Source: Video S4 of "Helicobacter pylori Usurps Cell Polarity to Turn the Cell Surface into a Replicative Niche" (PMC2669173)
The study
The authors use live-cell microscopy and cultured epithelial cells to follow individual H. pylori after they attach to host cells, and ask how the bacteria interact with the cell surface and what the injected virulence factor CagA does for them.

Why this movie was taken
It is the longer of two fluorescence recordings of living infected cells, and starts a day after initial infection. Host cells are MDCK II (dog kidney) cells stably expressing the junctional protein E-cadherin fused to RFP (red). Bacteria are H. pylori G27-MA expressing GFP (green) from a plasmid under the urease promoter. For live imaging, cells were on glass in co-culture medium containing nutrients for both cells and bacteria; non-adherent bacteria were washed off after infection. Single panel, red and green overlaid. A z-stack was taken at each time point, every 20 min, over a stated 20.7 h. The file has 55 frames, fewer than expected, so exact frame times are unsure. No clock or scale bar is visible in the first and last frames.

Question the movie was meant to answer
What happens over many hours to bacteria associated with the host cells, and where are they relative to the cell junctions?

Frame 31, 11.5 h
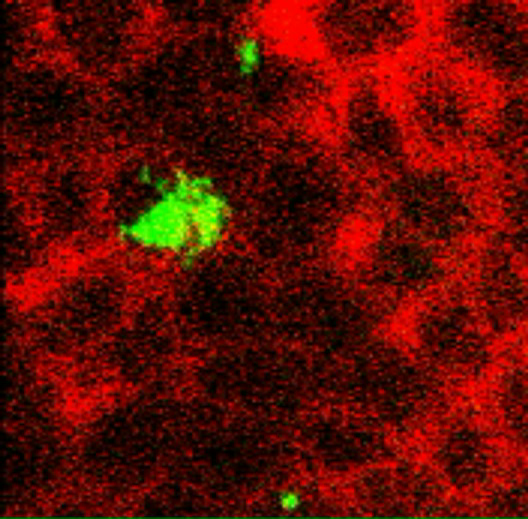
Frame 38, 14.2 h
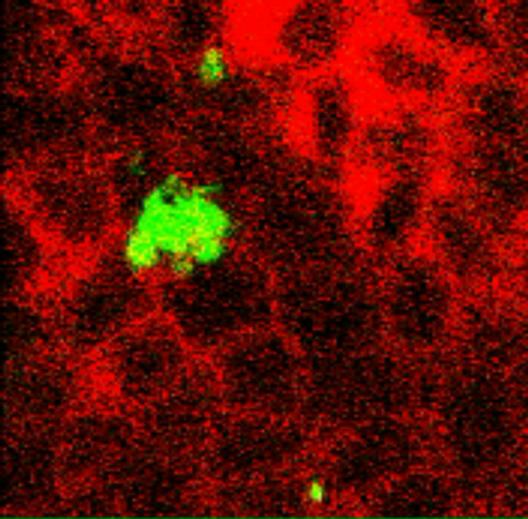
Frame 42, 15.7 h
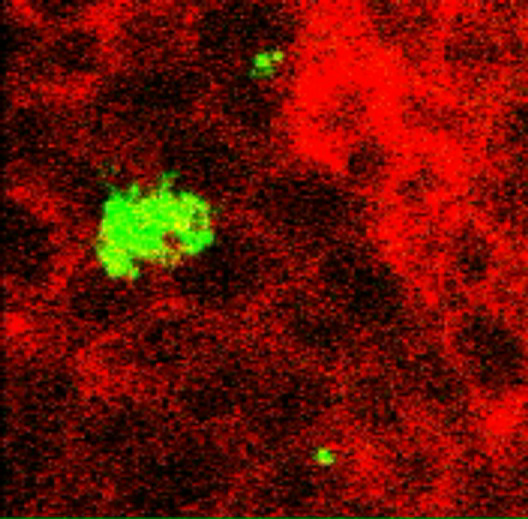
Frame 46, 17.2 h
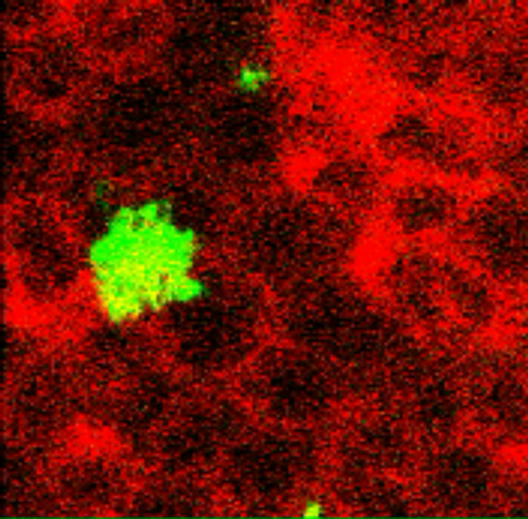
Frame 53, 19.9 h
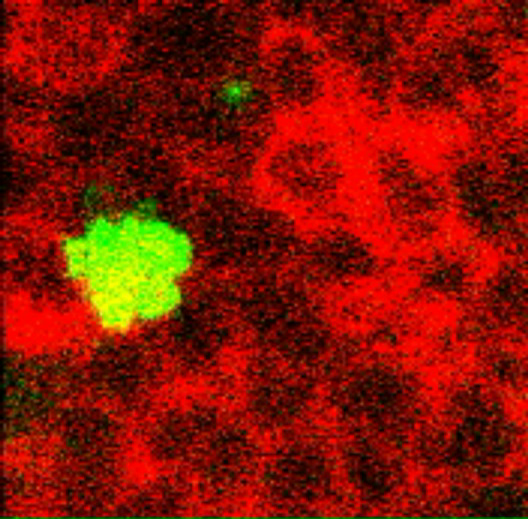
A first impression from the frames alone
A satellite beside the growing colony stays small for about 10 h, which weakens a purely local-niche explanation for non-growth. Seen: a dim GFP spot comes away from the colony edge around 10.0 h and remains just outside the same side to 20.7 h. It does not clearly enlarge while the colony more than doubles its footprint. The compact clump and the late arrival also stay small, so every small group fails to grow visibly and only the founding chain expands. Inference: the satellite probably shares the colony's host surroundings and medium, so poor local nutrients or the wrong host cell are harder to invoke. Bacterial state (dormant, damaged or coccoid cells), different depth, or cooperative growth that needs several neighbours could explain it. Division followed by loss of daughters would also look like no growth. This is one movie with few groups.

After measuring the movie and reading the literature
Dim speck beside growing bacterial colony stays small
One faint speck of H. pylori beside one growing colony shows no net growth for about 10 hours, but it began as a tip of that colony and seems joined to it again in some later frames, so it cannot show whether local surroundings, cell state or lost offspring kept it small.

The tests that would decide this cannot be run: there is no z-stack, viability marker or lineage label. A substitute test for defocus came out against my first reading, that the speck is merely out of the imaged layer.

H. pylori on cultured epithelium grow into clonal microcolonies. The first reader noticed a dim speck beside one colony that stays small while the colony expands, and argued that a poor local niche is then harder to invoke.

The speck is real: 1 satellite, present in 29 of 29 frames and not explained by halo or red bleed-through. The colony's footprint triples. The speck's signal has no net trend; it falls from about 24,000 units to 14,000 and recovers to about 19,000, and the rise after frame 32 is significant.

Its history differs from the description. It is the tip of a colony arm from about frame 21 and separates at about frames 26-28. In 13 of 13 frames from 27 to 39 no strong bridge to the colony is found; in 9 of 16 frames from 40 to 55 one is, by a test that leans towards finding bridges. Contact could be a persisting link or simply the colony spreading. It is as sharp as bright fragments elsewhere, although noise flatters dim objects. That leaves two main readings: a loosely associated colony fragment whose offspring merge or leave, about 0.5, or a dim bacterium that has stopped dividing, about 0.35. Neither cause was observed.

"Every small group fails to grow" holds for 2 of 4 groups. The clump fades. The late arrival brightens about 1.6-fold from its low at frame 32, and a fragment below the colony enlarges while isolated and then lies against the colony, both on few frames.

The niche inference does not follow. Nearness in a flattened image does not show shared host cell, junction or height, and the red signal is too blurred to decide. A need for several neighbours is unlikely, as one or two adhered bacteria multiply in 3 of 3 other movies.

The paper shows this experiment in Fig 1E, where faint unmarked signal is visible at the same edge. Its Fig 6H, the nearest result I opened, plots many wild-type groups still small at days 1 and 3 beside a few large ones. What remains new is one live, unlabelled example of a colony fragment with no net gain. Interest is low.

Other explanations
1) One damaged, dormant, coccoid or otherwise non-dividing bacterium with low GFP (about 0.35). For: dim ring or crescent; not demonstrably defocused; no net gain in 10.7 h, when the median cycle of 227 min (Fig 1F) gives about 2.8 divisions. Against: signal recovers after frame 42; Fig S4 shows spiral, not coccoid, wild-type free bacteria at days 1 and 3 (one example each); no viability marker.
2) Worse spot: other host cell, junction or height (about 0.07). Not excluded, since red is too blurred to assign the speck; nearness in projection does not show shared surroundings.
3) Out of the imaged layer as the main cause (about 0.04). The sharpness test went against it.
4) Cooperative growth needing several neighbours (about 0.02). Against: 1-2 adhered bacteria multiply in 3 of 3 other movies.
5) Halo, bleed-through or compression (about 0.02). Matched controls argue against it.

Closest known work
NEAREST, opened: PMC2669173 (the source), Fig 6H. Same: wild-type small groups coexist with large ones on MDCK cells. Differs: fixed samples, so late arrivals and non-growers are not separated. What is left as new: one live example of a clone-derived fragment with no net gain beside its growing colony.
PMC3093365 (opened at keyword passages): size per microcolony over days, iron and VacA. Differs: fixed populations, no satellites found.
PMC6497225 (opened at keyword passages): few founders make clonal gland islands in mice. Differs: bottleneck at stomach scale.
PMC7345126 (opening of abstract only): coccoid H. pylori as a non-replicating state; review.
PMC10117878 (opening of abstract only): single-cell heterogeneity of uropathogenic E. coli; other organism, under flow.

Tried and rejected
Out-of-plane tip, my first leading reading, was dropped after the sharpness test failed to support it. Fixed-threshold area breaks up near threshold, so matched-distance controls were used. Halo and red bleed-through rejected. No repeated frames: successive differences 15.7-23.0 grey levels. Bleaching does not explain the recovery after frame 42. The claim that all small groups are static was rejected (2 of 4). Weak points: centres were hand-seeded from a check, identity through frames 31-33 and 45-55 is likely, not proven; the bridge test is biased towards bridges; growth of the late arrival and lower fragment rests on few frames. Six searches, of titles and abstracts only, found no report of satellites beside H. pylori microcolonies.

